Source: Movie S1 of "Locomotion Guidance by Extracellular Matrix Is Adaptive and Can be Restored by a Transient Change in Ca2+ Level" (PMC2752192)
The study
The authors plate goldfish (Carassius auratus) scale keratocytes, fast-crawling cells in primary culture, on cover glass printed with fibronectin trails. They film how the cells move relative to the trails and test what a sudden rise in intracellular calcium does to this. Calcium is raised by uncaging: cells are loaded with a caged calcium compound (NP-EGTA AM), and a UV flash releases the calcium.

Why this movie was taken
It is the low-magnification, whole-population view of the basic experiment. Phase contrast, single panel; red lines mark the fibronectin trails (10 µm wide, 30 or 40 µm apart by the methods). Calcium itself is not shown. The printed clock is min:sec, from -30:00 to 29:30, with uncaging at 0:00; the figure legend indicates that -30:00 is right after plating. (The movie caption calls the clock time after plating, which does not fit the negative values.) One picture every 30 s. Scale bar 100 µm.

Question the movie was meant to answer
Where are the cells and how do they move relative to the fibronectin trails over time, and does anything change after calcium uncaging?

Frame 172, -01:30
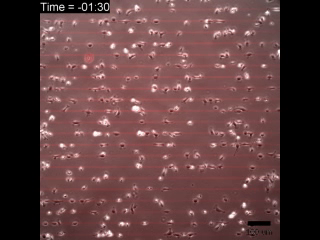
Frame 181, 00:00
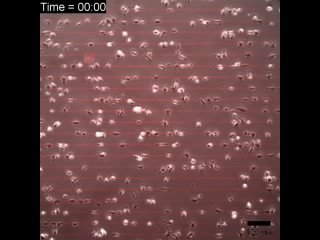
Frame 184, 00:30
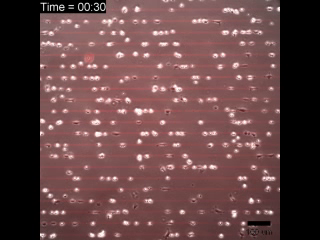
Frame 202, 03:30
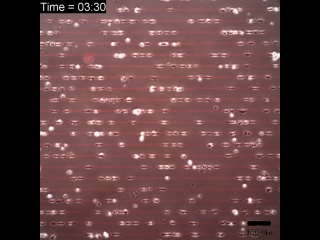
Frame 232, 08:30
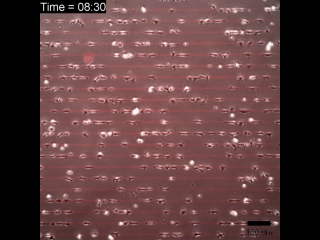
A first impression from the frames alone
The flash sorts off-trail cells into two classes: tethered slanting cells snap back, compact gap cells stay stranded. Frames: left of centre, crosswise or slanting dark cells that touch a trail at 00:00 sit on that same trail as bright bodies at 00:30. Compact bright cells already in the gap barely move and stay round for many minutes. Inference: contraction recaptures only cells that still hold ligand, so the flash may act as a pull test showing which trail bears a cell's strongest adhesion. This would explain why some cells never rejoin.

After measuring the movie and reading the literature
Calcium flash pulls near-trail cells onto trails
Within 30 seconds of a calcium flash, crawling fish skin cells round up and 73 of 103 lying just off a sticky trail shift towards it (3 shift away), while cells deep in the gaps show no clear shift; what a cell looked like or touched before the flash only loosely predicts whether it returns.

Two parts of the finding fail or stay open. Whether the flash reveals a cell's strongest trail could not be tested, because no followed cell clearly spanned two trails. And objective footprint contact before the flash does not predict return (p = 0.45, 1.0, 0.14 at three thresholds).

What is seen is a fast, mostly short-range shift. Half an hour after plating many keratocytes lean off or cross their fibronectin trails. At the flash most of them round up, and in one 30 s time point the share of cell signal on trails rises from 0.71 to 0.85. The paper plots this jump, about 60% to 89% (Fig 1B). Among linked cells 3-13 µm from a trail's midline, 73 of 103 moved towards it and 3 away; the mean shift, 0.89 px, is three times the largest of 14 pre-flash steps. Cells deeper in the gaps, 11 of 32 towards and 6 away, are not separable from baseline, and their number barely falls, 35 to 32.

The two classes are a tendency only. Scoring by eye, not blind, gave return in 17/27 touching versus 3/14 non-touching cells, and 16/23 spread versus 4/18 compact. Exceptions run both ways: five slanting, touching cells rounded into the gap, and three compact bright cells moved onto trails. Nor were stranded cells a standing compact population: only 7 of 21 showed a bright body at that place 90 s earlier, 20 of 21 remained at 3.5 min, and 7 of 21 at 16 min. Three that never left were bright and fixed at least 10 min before the flash, so no failed pull is needed for them.

I favour retraction towards the part of the cell over fibronectin (about 0.65). One IRM cell narrows to a contact strip along its path with a trailing fibre, but it was already heading for the trail. Another uncaged cell, on uniform fibronectin, reoriented without becoming a bright ball. Fig 3A, one cell, shows crawling slowing after uncaging. The force and the anchor are inferred; Movie S1 images neither. Pure contraction to the cell's own centre predicts no extra shift towards trails, so it fits less well, though a changing brightness centroid could mimic part of it.

The authors credit integrin reactivation, with evidence at 2-5 min, which may govern later guidance. Limits: one field, 4.5 µm pixels, halos, 30 s sampling. Keratocyte adhesion-contraction balance is known (PMC3086868); only the measured range and direction of the shift are left as new.

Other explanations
1. Pure contraction to each cell's own centre (about 0.15). For: distance predicts about as well as contact; far cells are unclear. Against: it predicts no net shift towards trails beyond baseline, but 73/103 vs 3/103 is seen. Not fully excluded, since a brightness centroid can move as a crescent cell turns into a ball.
2. Two fixed classes, tethered vs compact stranded (about 0.1). For: non-blind tables, p = 0.02 and 0.004. Against: null objective tests, exceptions both ways, and only 7/21 stranded cells in place 90 s earlier.
3. Integrin reactivation and renewed guidance, the authors' account (about 0.05 as the cause of the first 30 s; open for later minutes). For: Figs 2E and 3G-J show active integrin and phosphorylation changes at 2-5 min. Against: their timing is later than the 30 s jump, and Fig 3A shows crawling slowing.
4. Artefact (about 0.05): halo shrinkage, detection bias or merged clusters. Trails are a fixed overlay, one frame per time point was used, and individual cells visibly shift.

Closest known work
Nearest: PMC2752192 (source, opened): same event, population jump and one IRM cell; it lacks per-cell sorting and the distance dependence, and explains the return by integrin reactivation.
PMC3086868 (opened, passages): keratocytes crossing patterned adhesion boundaries; adhesion and myosin contraction together set shape and flow. Same cell type and logic; no calcium flash or recapture.
PMC10165398 (abstract opening only): partial adhesion loss triggers actomyosin-dependent rounding with retraction fibres; other cells, no stripes.
PMC7614879 (abstract opening only): retraction fibres preserve memory of interphase shape in mitosis; analogous tethering.
Left as new: only the measured short range and direction of the shift in this one movie. Searches cover open PMC titles and abstracts only.

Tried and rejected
Footprint contact at three thresholds and dark-body spread marker: not significant. Visual scoring favoured the claim but was not blind. Far-cell shift: not separable from baseline, so 'far cells are unaffected' is not claimed. Off-to-on rate alone: a modest excess only, 9/35 vs maximum 21%. Bridging-cell test: no clear case. S4 segmentation is unreliable where the cell pinches (frames 55-60, 120). Direction of travel as a predictor of stranding was suggested by the galleries but not measured per cell.

